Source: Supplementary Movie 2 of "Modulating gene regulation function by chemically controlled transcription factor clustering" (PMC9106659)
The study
The authors build a synthetic transcription factor (rTetR-3×VP16 fused to EGFP) for human U2OS cells. Rapamycin is used to control its tendency to cluster, and doxycycline switches on its DNA binding. They ask what clustering does to target gene activity.

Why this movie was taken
It follows transcription live in monoclonal U2OS-7TetO cells, which carry multiple integrated copies of a reporter gene with seven TetO sites and 24 PP7 stem loops. Only mCherry is shown (grey): PCP-3×mCherry binds PP7 loops in new reporter RNA, so an actively transcribing gene copy can be detected as a local spot above the diffuse signal. The transcription factor itself is not shown. Four panels, each following one representative cell, left to right: 0.1, 1, 10 and 100 nM rapamycin, added 12 h earlier. Doxycycline (0.3 µg/mL) was added when imaging began. One frame per 10 min, 500 min in total; five z slices were taken (probably shown as a maximum projection). Scale bars 10 µm.

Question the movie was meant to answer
Does reporter transcription over time differ between rapamycin concentrations, and if so, how?

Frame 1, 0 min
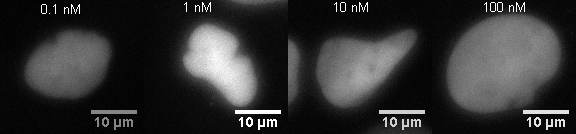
The system is a switchable gene: in these U2OS cells, many integrated reporter copies wait for a synthetic activator. rTetR binds the seven TetO sites only when it holds doxycycline. Its VP16 domains should then recruit Mediator and the general transcription machinery, so that RNA polymerase II initiates. Each transcript folds into 24 PP7 loops that bind PCP-3×mCherry, so a gene copy carrying several nascent RNAs concentrates mCherry into a spot, which fades as RNAs are released and initiation stops. Rapamycin, probably by bridging dimerizing domains, has had 12 hours to set how readily the activator clusters. Clustering might concentrate coactivators at the genes, or hold the activator in unproductive assemblies; the movie can show the effect on RNA output, but not the clusters themselves.

At doxycycline addition, the reporters are silent as far as this assay can tell. In all four cells PCP-mCherry is diffuse and concentrated in what is most likely the nucleus, with no convincing spot, so rapamycin pretreatment alone has not visibly activated the genes. The 1 nM cell, with its lobed nucleus, looks brightest, but its nucleus is also the most compact, about 180 µm² in outline against about 400 µm² at 100 nM, and its summed signal is lower than that of the 100 nM cell. Crowding of PCP into a small, probably thick nucleus may therefore explain much of the brightness, and the panels may not share one display scale. That dense free pool could hide weak transcription, so overall brightness should not be read as reporter activity.

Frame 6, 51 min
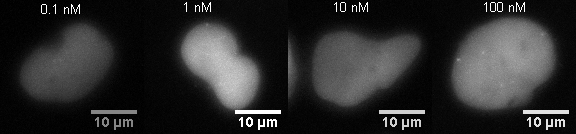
The first reporter copies are switching on, most clearly in the 100 nM cell. Faint PCP-mCherry spots appear near its nuclear edge at about 20 min, and by 31 to 51 min several scattered sites stand out: copies on two opposite edges that recur in successive frames, and a small interior group near the nuclear notch. Their spread fits reporters integrated at many loci, and their staggered appearance suggests that each copy starts independently. Polymerase needs only minutes to cross a loop array of this size, so most of the lag probably goes into doxycycline entry, rTetR binding, coactivator recruitment and chromatin opening.

The 0.1 nM cell shows one distinct spot at 31 and 41 min and two at 51 min, so the lowest dose does not delay the start much. The 1 nM cell has at most a faint point at its edge at 51 min, and the 10 nM cell none that convinces. Onset therefore does not follow dose, and with one cell per dose the lead at 100 nM could be cell-to-cell variation. The diffuse signal dims in the other three cells but brightens at 100 nM, mostly because their nuclei spread while the 100 nM nucleus contracts; summed over each nucleus it falls only about 8 to 12% in all four, perhaps by bleaching, and does not report transcription.

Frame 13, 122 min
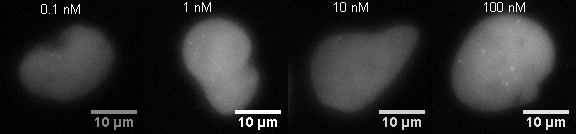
More reporter copies are firing, and they do so intermittently rather than switching on and staying on. In the 100 nM cell the detectable PCP-mCherry sites rise from about four at 51 min to about seven at 102 min, in the interior group near the notch, an upper interior site and both edges. The interior group then goes dark at 112 min, while one edge copy and the upper interior site stay bright, and several sites are visible again at 122 min. This fits bursting: a promoter holding activator initiates a batch of polymerases, then falls silent as their RNAs are released. Because neighbours switch off while others stay on, the cell's activator has not simply been lost, although movement of sites out of the five z slices could mimic part of this.

The other cells now respond too, with fewer sites. The 0.1 nM cell keeps one or two near its nuclear indentation in every frame, the 1 nM cell shows brief points from 61 to 112 min, and the 10 nM cell shows its first at 71 min toward the tapered end, two there at 102 min, and one at its edge at 122 min. Low rapamycin therefore permits transcription, while the 100 nM cell's lead has widened.

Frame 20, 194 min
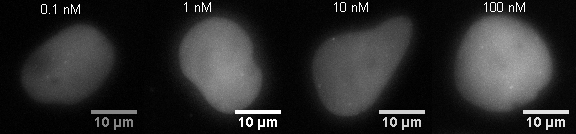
Reporter copies within one nucleus follow different rhythms, which suggests that each locus controls its own initiation even though all share the same activator pool. In the 100 nM cell one edge copy, already recurrent since 20 min, is visible in every frame from 133 to 184 min and missing at 194 min; it is probably sustained by repeated polymerase loading. The opposite edge copy is active from 133 to 163 min and then off, an upper interior copy peaks at 143 min and fades by 184 min, and the interior group near the notch shows three bright sites at 173 min and only one by 194 min. Together these copies give the cell its broadest activity so far, about seven detectable sites at 153 to 163 min, before the number falls to two or three. Nuclear rotation and focus leave some uncertainty about identity.

The 10 nM cell is catching up modestly: the edge site seen at 122 min recurs and is strongest at 194 min, with others near the blunt end and the taper. The 0.1 nM cell shows two to four sites at 173 to 194 min as its nuclear indentation fills out. The 1 nM cell has its first distinct pair at 163 to 173 min, and the one near its smaller lobe recurs at 194 min.

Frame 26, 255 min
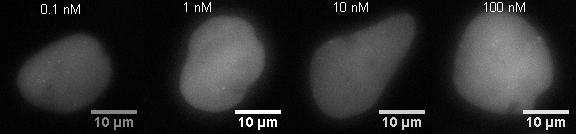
Single reporter copies at every dose now come back in frame after frame, so transcription is repeated reloading of a few loci rather than scattered single flashes. In the 1 nM cell, sites in the half of the nucleus formed by the smaller lobe are active at 204 and 214 min, two are distinct at 235 and 245 min, and one remains at 255 min, while the lobes merge into a rounder outline. Released RNA would diffuse away, so a site lasting 20 min or more probably means that polymerases keep loading there. It also shows that this cell's bright free pool does not hide all transcription, although weaker sites could still be missed.

In the 100 nM cell the edge copy that was missing at 194 min is back in every frame from 204 to 255 min. Around it the output swings: several sites at 214 min, one dominant interior site plus the edge copy at 224 min, five strong sites at 235 min, and mainly the edge copy by 255 min. The 10 nM cell's edge copy is bright from 204 to 214 min, lost at 224 min and active again from 235 to 255 min, joined by three other sites at 245 min. The 0.1 nM cell keeps one to four interior sites, about as many as the 1 and 10 nM cells, so the lower doses are not yet ranked.

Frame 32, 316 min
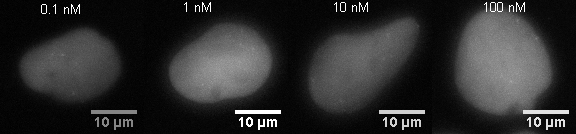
Reporter activity in the 100 nM cell falls, recovers and falls again, but is not shut off. At 265 min only two or three faint sites remain and even its long-recurring edge copy is missing; from 276 to 296 min the opposite edge copy and interior copies fire strongly; and at 306 and 316 min about three weaker sites remain, including the first edge copy again. Different copies thus carry each phase, which fits independent promoters that stop and restart initiation, although the movie does not show whether activator leaves in between.

The 1 nM cell uses more of its copies: one in the upper nucleus at 276 min, one near the edge from 286 to 306 min, one low in the nucleus from 296 min and one on the right side at 306 to 316 min. Its nucleus is reshaping and perhaps turning, which could carry sites into or out of focus. The 10 nM cell's recurrent edge copy is strong at 265 to 276 min, a second edge site at its blunt end joins from 296 min, and five sites are detectable at 306 min. The 0.1 nM cell keeps up to three, two of them a steady interior pair from 296 to 316 min. At 306 to 316 min the four cells show similar numbers of active copies.

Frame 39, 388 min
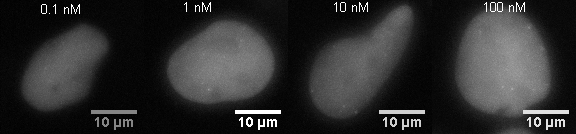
The doses separate again as reporter copies in the 100 and 10 nM cells become busier and those in the 0.1 nM cell fall silent. In the 100 nM cell the long-recurring edge copy is present in every frame from 327 to 388 min, the opposite edge site returns by 337 min, and interior sites join from 347 min, reaching a broad pulse at 367 to 388 min. The same loci keep reappearing, so promoters probably keep or regain activator and load new polymerases after each quiet spell, although sites moving through focus could contribute.

The 0.1 nM cell goes the other way. Its interior sites are lost at 327 min, one recurs at 337 to 357 min, weakens by 367 min and is not convincing at 378 or 388 min. Its nucleus narrows and reorients meanwhile, so lost focus could add to a real drop in initiation.

The 1 nM cell has one copy low in its nucleus that lights up repeatedly from 337 min and is strongest at 378 to 388 min, with a second above it at 357 to 378 min. The 10 nM cell averages about three sites per frame, more than before: its recurrent edge copy is bright at 337 to 347 and 367 min, the blunt-end site persists, and two sites near its lower edge appear at 388 min. With one cell per dose, this remains a comparison of four cells.

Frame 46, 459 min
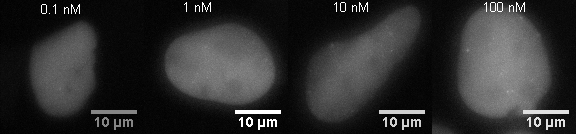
Reporter copies in the 100 nM cell stay active through this interval, many of them loci that have fired before. The PCP-mCherry site at the edge opposite the long-recurring copy is visible in every frame from 398 to 459 min, weakest at 418 min. If it is one locus, its promoter has reloaded polymerase for about an hour, longer than a single burst would probably last. The first edge copy fades at 408 min, then recurs from 418 to 449 min. Interior copies near the notch swing faster: strong at 398 to 408 min, weak at 418 min, clear at 429 min, weak at 439 min and showing again at 449 to 459 min.

The 10 nM cell has a distinct pair in its tapered end at 398 to 408 min, one member still bright at 418 to 429 min, and its recurrent edge copy returns at 439 to 459 min, so it now holds more active sites than the other two low-dose cells. The 1 nM cell's low copy is clear at 408, 429 and 449 min and faint at 459 min, with up to four sites in the nucleus between 408 and 418 min. The 0.1 nM cell has only faint candidates, at 408, 418 and 459 min, so its transcription is sparse but perhaps not off. Mean site number still rises from 0.1 to 1 to 10 to 100 nM in these four cells.

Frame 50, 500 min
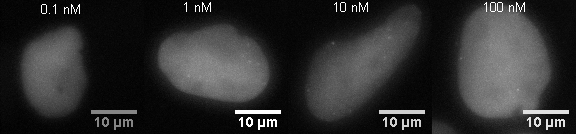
Reporter activity in the 100 nM cell declines while the 1 and 10 nM cells keep firing, so the order of the doses changes at the end. The 100 nM cell drops to one to three sites: the edge site seen since 398 min is last clear at 469 min, an interior copy persists from 469 to 490 min, the long-recurring edge copy is last seen at 480 min, and at 500 min one edge and one interior site remain. Its nuclear outline stays as sharp as before, so gross defocus does not explain the drop, though small shifts could hide single sites.

In the 10 nM cell a pair in the tapered end is active from 469 min and brightest at 490 min, when other sites join; one stays bright at 500 min as the recurrent edge copy brightens. In the 1 nM cell a copy low in the nucleus is visible in every frame from 469 to 500 min, probably by continued polymerase loading, and several copies toward the right appear at 500 min. The 0.1 nM cell shows only faint candidates.

Across the movie, the 100 nM cell started earliest and had the most active copies until about 460 min, and 0.1 nM ended weakest. Stronger clustering may thus favour more frequent firing, but one cell per dose and unseen activator leave this unproven.

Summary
Doxycycline lets the synthetic activator bind TetO sites beside each integrated reporter. Its VP16 domains should then recruit the transcription machinery, and PCP-mCherry collects on PP7 loops of nascent RNA, marking active copies. No copy was convincingly active at 0 min. The first sites appeared at about 20 min at 100 nM, 31 min at 0.1 nM, 51 to 61 min at 1 nM and 71 min at 10 nM, a lag that probably covers drug entry, activator binding and promoter opening. Copies then fired intermittently, as expected for bursting, but often at the same places: one edge copy in the 100 nM cell was detectable in most frames from 20 to 480 min, and one in the 10 nM cell in most frames from 122 to 500 min. The 100 nM cell rose to about seven sites at 102 and again at 153 to 163 min, dipped at 112, 194 and 265 min, kept about three weaker sites at 306 to 316 min, was busy again at 367 to 459 min and declined to one to three sites by the end. The 10 nM cell gained sites gradually, from about one per frame at 61 to 122 min to about three after 327 min. The 1 nM cell kept one or two, and the 0.1 nM cell about two until 316 min and almost none after 367 min.

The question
Partly. Transcription differed among these four cells: the 100 nM cell started earliest and averaged about four to six sites per frame from 61 to 459 min, against three or fewer in most frames of the others. The contrast looks like earlier firing at more copies, fitting the idea that clustering favours activation. The doses do not form a fixed series, however. The 0.1 nM cell started before the 1 and 10 nM cells and matched them until about 255 min; averages ranked in dose order only from about 327 to 459 min; the four cells were similar at 306 to 316 min; and the 100 nM cell fell below the 10 nM cell at 490 to 500 min. The bright free pool at 1 nM hides weak sites, most strongly at the start, so its early count is a lower limit. One cell per dose, unseen activator and possible focus loss prevent a causal conclusion. Spot counts and intensities from many cells are needed.

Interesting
Copies sharing one nucleus seem to fire largely independently. Four recurrent sites followed in the 100 nM cell showed little correlation in brightness (coefficients about -0.1 to 0.3), so promoter-level chance probably dominates over swings in the shared activator, although the general lull at 265 min and the late decline could still have a common cause. In another system, two HIV-1 copies in one cell were uncorrelated at rest and became more correlated on stimulation [PMC13651875]. Confidence is moderate, since identities rest on position in a turning nucleus. Tracking sites in full z stacks with the activator imaged would decide.

Detected sites lay near the nuclear edge more often than area predicts at 10 and 100 nM (46% and 36%, against about 24% and 20% of the scanned area), but not at 0.1 or 1 nM. A few recurrent copies supply many of these detections, so this probably reflects which copies are active more than a rule about the periphery, and lower background at the edge makes spots easier to see. Confidence is low. DNA FISH for all copies plus a lamina marker would show whether active ones are enriched.

The 100 nM nucleus was the largest at the start, about 400 µm² against 180 to 230 µm² in the others. It might hold more DNA, hence more reporter copies, independent of clustering. The size difference is clear, but it shrinks as the 1 and 10 nM nuclei spread, so part of it may be flattening. DNA content and copy number per cell, plus a non-clustering activator given the same rapamycin, would test this.

